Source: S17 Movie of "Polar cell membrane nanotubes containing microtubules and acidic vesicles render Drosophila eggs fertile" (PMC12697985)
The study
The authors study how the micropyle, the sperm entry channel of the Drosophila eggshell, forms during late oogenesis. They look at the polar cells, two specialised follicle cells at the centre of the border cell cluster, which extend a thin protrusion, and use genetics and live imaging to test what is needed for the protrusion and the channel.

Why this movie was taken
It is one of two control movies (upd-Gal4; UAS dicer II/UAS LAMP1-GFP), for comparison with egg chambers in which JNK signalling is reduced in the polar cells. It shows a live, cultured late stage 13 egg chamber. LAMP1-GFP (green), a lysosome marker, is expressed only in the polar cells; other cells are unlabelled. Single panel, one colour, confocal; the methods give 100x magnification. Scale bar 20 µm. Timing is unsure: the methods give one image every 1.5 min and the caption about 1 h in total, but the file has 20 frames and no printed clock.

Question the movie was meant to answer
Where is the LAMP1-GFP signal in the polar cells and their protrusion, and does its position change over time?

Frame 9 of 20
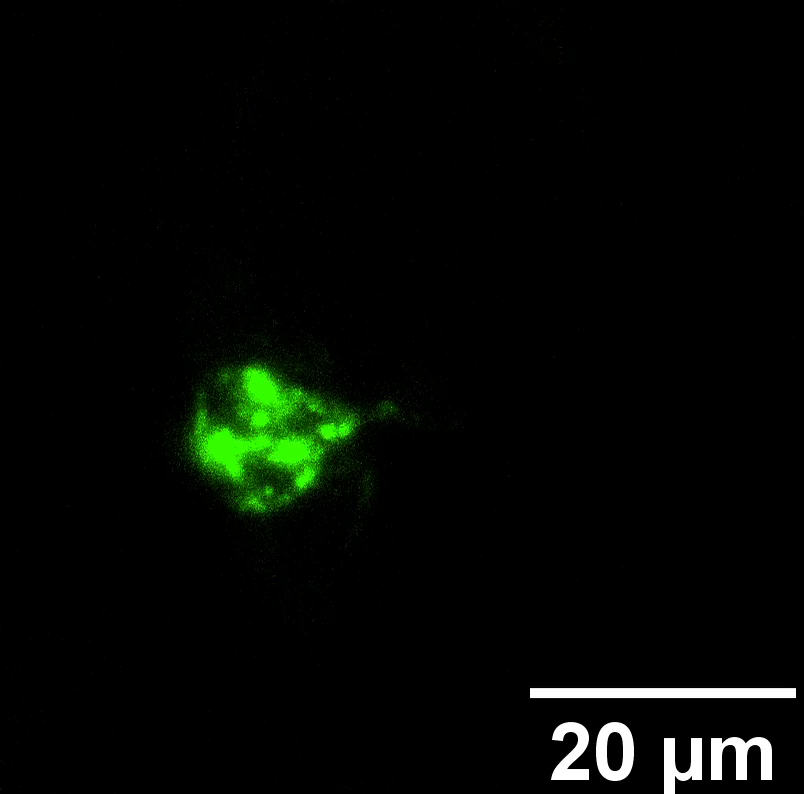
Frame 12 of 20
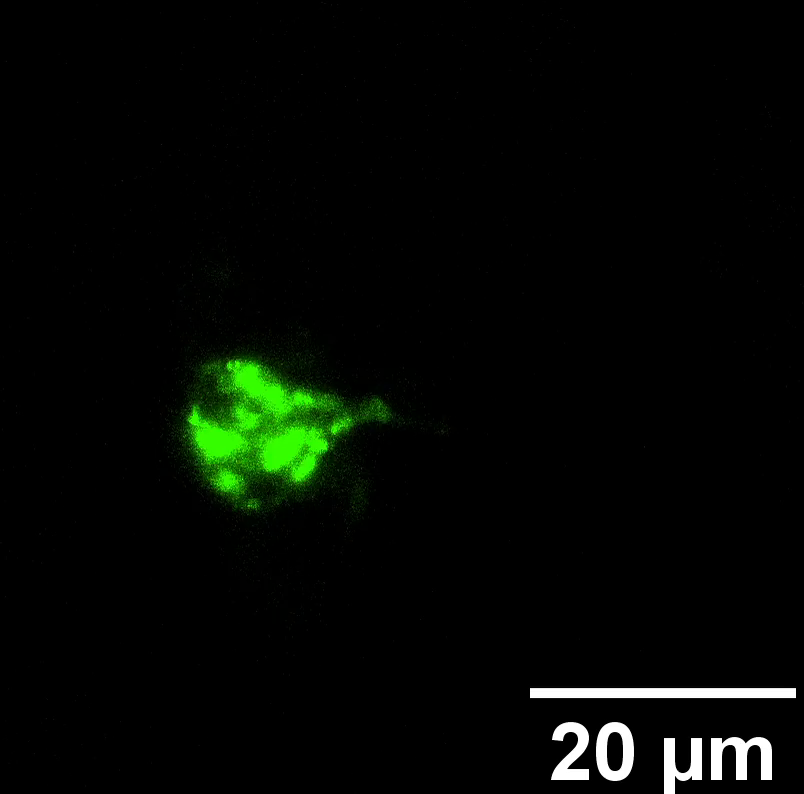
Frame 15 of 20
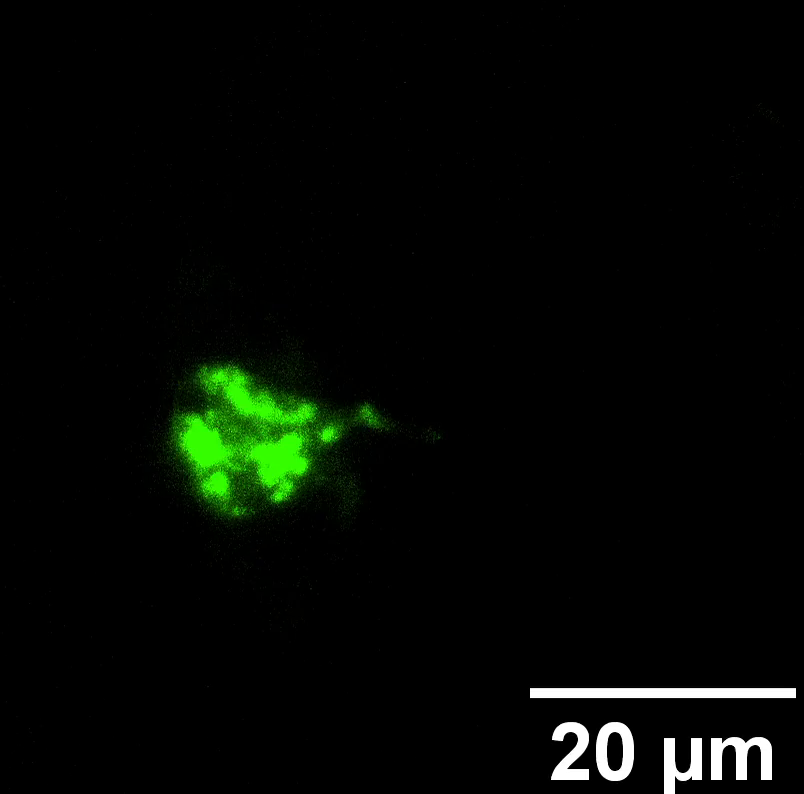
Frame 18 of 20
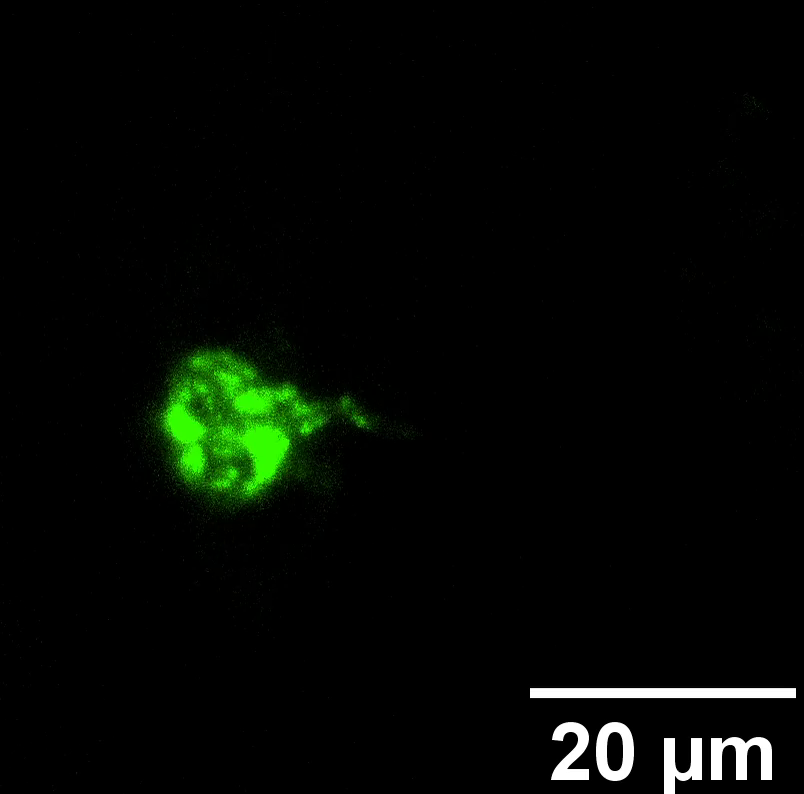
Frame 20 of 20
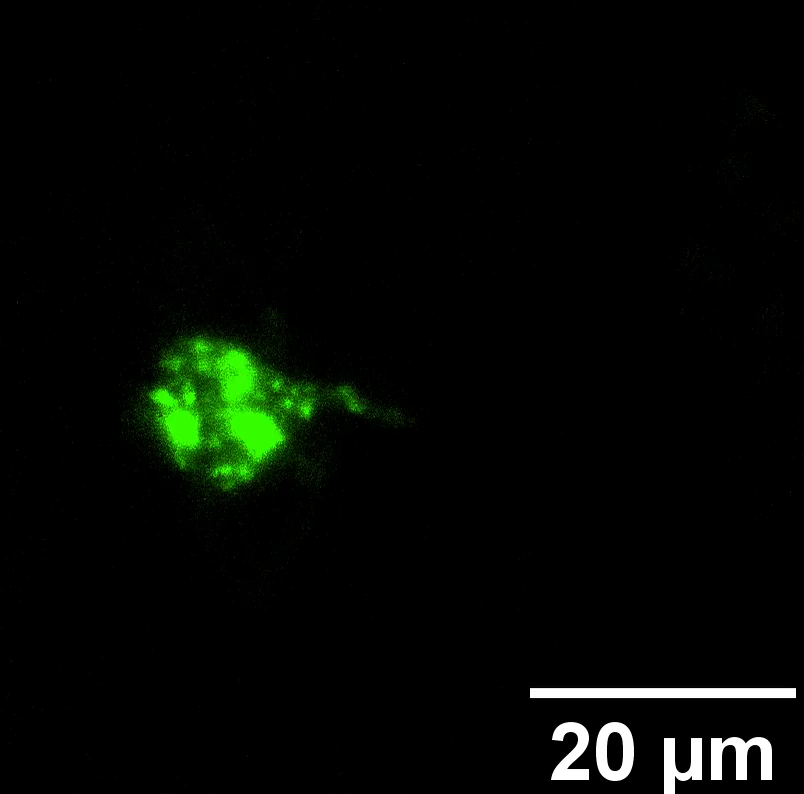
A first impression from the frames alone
LAMP1 rises in the protrusion from base to tip, with no bright lysosome seen crossing the neck. Seen: the weak proximal spot brightens from about frame 10 and stays bright. The process beyond it becomes clearly visible as a continuous line only in frames 19 to 20. Bright bodies at the root stop about 3 µm short of the spot. Inference: the polar cells may be loading the protrusion with lysosomal membrane through carriers too small or fast to resolve, which could prepare it for degradation from within. Caution: the late distal rise coincides with a changed view of the cell bodies, so a focus shift could cause that part. The earlier proximal rise, sustained over several frames, is harder to explain that way.

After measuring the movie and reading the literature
Lysosome marker fills the protrusion from its base
In one cultured fly egg chamber, a lysosome marker brightened along a thin cell protrusion in order from its base to its middle, with small marker spots visible inside it, which fits the lysosome transport the authors already report, although a changing view could cause part of the rise.

The polar cells send a thin protrusion towards the eggshell, and the authors propose that lysosomes travel along it to help open the sperm channel. The first reader saw LAMP1 rise in this protrusion from base to tip without a bright lysosome crossing the neck.

The test the idea most needs, LAMP1 relative to a membrane marker in this protrusion, cannot be done here: the movie has one colour and one plane.

In this one chamber the rise is there. Neck and spot roughly double around frames 10-12, the next 1.5 µm rises in frames 14-18, and the stretch at 2.4-4.5 µm only in frames 18-20. The last stretch does not rise, so the order is base to middle. Display clipping exaggerates it; with an assumed offset added back, rises of about 2-3-fold remain.

The second half of the statement is partly wrong. Large bodies stay at the root, but the spot splits and a second bright punctum lies further out, up to about 1.8 µm, before falling back to 1.1 µm in frame 20; small puncta sit in the neck late on. Invisible carriers are not required.

Could the view have changed? S16 is the same recording with transmitted light. The tissue changes smoothly through frames 8-12, so a sudden focus jump does not explain the proximal rise. By frames 19-20 the view has changed and drift reverses, so the distal rise is insecure.

Two other control chambers carry a membrane marker. In S14 the ratio roughly doubles 2-6 µm from the tip while it falls in the cell body. But membrane itself brightens there, other segments stay flat or fall, and the whole-protrusion ratio only moves from 0.49 to 0.58. S12 shows smaller, mixed changes. Neither shows the base-to-tip order, which therefore stands in one of three control chambers. In the single JNK-reduced chamber protrusion signal falls, but so does the cell body, so it is not a clean negative.

My best reading, about 55%, is entry of LAMP1-bearing puncta, amplified by a changing view; a view change as the main cause is about 35%. Entry of lysosomes is the paper's own conclusion: text, Fig 8, Fig 9F-J (this very chamber) and the Fig 10 model show it. What I did not find there is a profile of intensity against position and time. Degradation from within has no evidence here; the authors link lysosomes to opening the eggshell. Whether the neck sorts lysosomes by size remains untested.

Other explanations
1. Focus or tilt change brings the protrusion into the plane: about 35% as main cause, and a likely contributor to frames 18-20. For: DIC correlation to frame 9 falls to 0.32-0.41 by frames 19-20, and drift reverses (y -7, -5 px per frame) just as the distal segment rises; out-of-plane haze falls to 0.5x by frame 7 and about 0.35-0.5x later; membrane also brightens in S14. Against: no DIC jump at frames 9-12; the structure widens; the tip segment does not rise.
2. Sliding or foreshortening of the kinked process: about 5%. Visible tip stays at 5.6-6.6 µm.
3. More LAMP1-GFP expression overall: about 2%. Body rises only up to 1.22x, though partly saturated.
4. LAMP1-GFP spreading on the protrusion's surface membrane: about 3% as sole cause. The dim continuous line fits; discrete puncta do not.

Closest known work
Nearest: PMC12697985 (opened; source). Same chamber, same claim of lysosomal movement into the protrusion, with JNK dependence. Left as new: only a segment-by-segment profile in 1 chamber and a rough ratio to membrane in 2.
- PMC7769618 (passages opened): fly testis stem-cell microtubule nanotubes; receptor passes to hub cells and is degraded in hub lysosomes. Same kind of structure; the lysosomes are in the receiving cell, not moving along the nanotube.
- PMC12907387 (passages opened): review of lysosome transport along microtubules and in tunnelling nanotubes. Background.
- PMC6334976 (passages opened): zebrafish micropylar cell bores the egg envelope with a tubulin-rich protrusion. Same function; no lysosome passage came back.
- PMC6787037 (not opened, abstract only): macrophage nanotubes deliver cystinosin-bearing lysosomes between cells.

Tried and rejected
- First ridge tracker lost the dim process in early frames and gave false distal fold changes; replaced.
- S16 as a repeat of S17: same recording, correlation 0.97. S19 as a second mutant: same recording as S18, correlation 0.97.
- Splice or repeated frames: consecutive differences never zero.
- Saturation: none in the protrusion.
- Out-of-plane 'leg' as a focus marker: too noisy.
- S14 ratio measured from the body centroid (10-12 µm, 0.55 to 0.93) could be shifted by centroid movement; repeated from the tip, and a smaller set of segments rises. The S14 tip estimate itself moves from 17.8 to about 15.8 µm after the first quarter, so its first step is uncertain.
- Red and green in S12 and S14 come from blue subtraction of compressed merges: approximate.

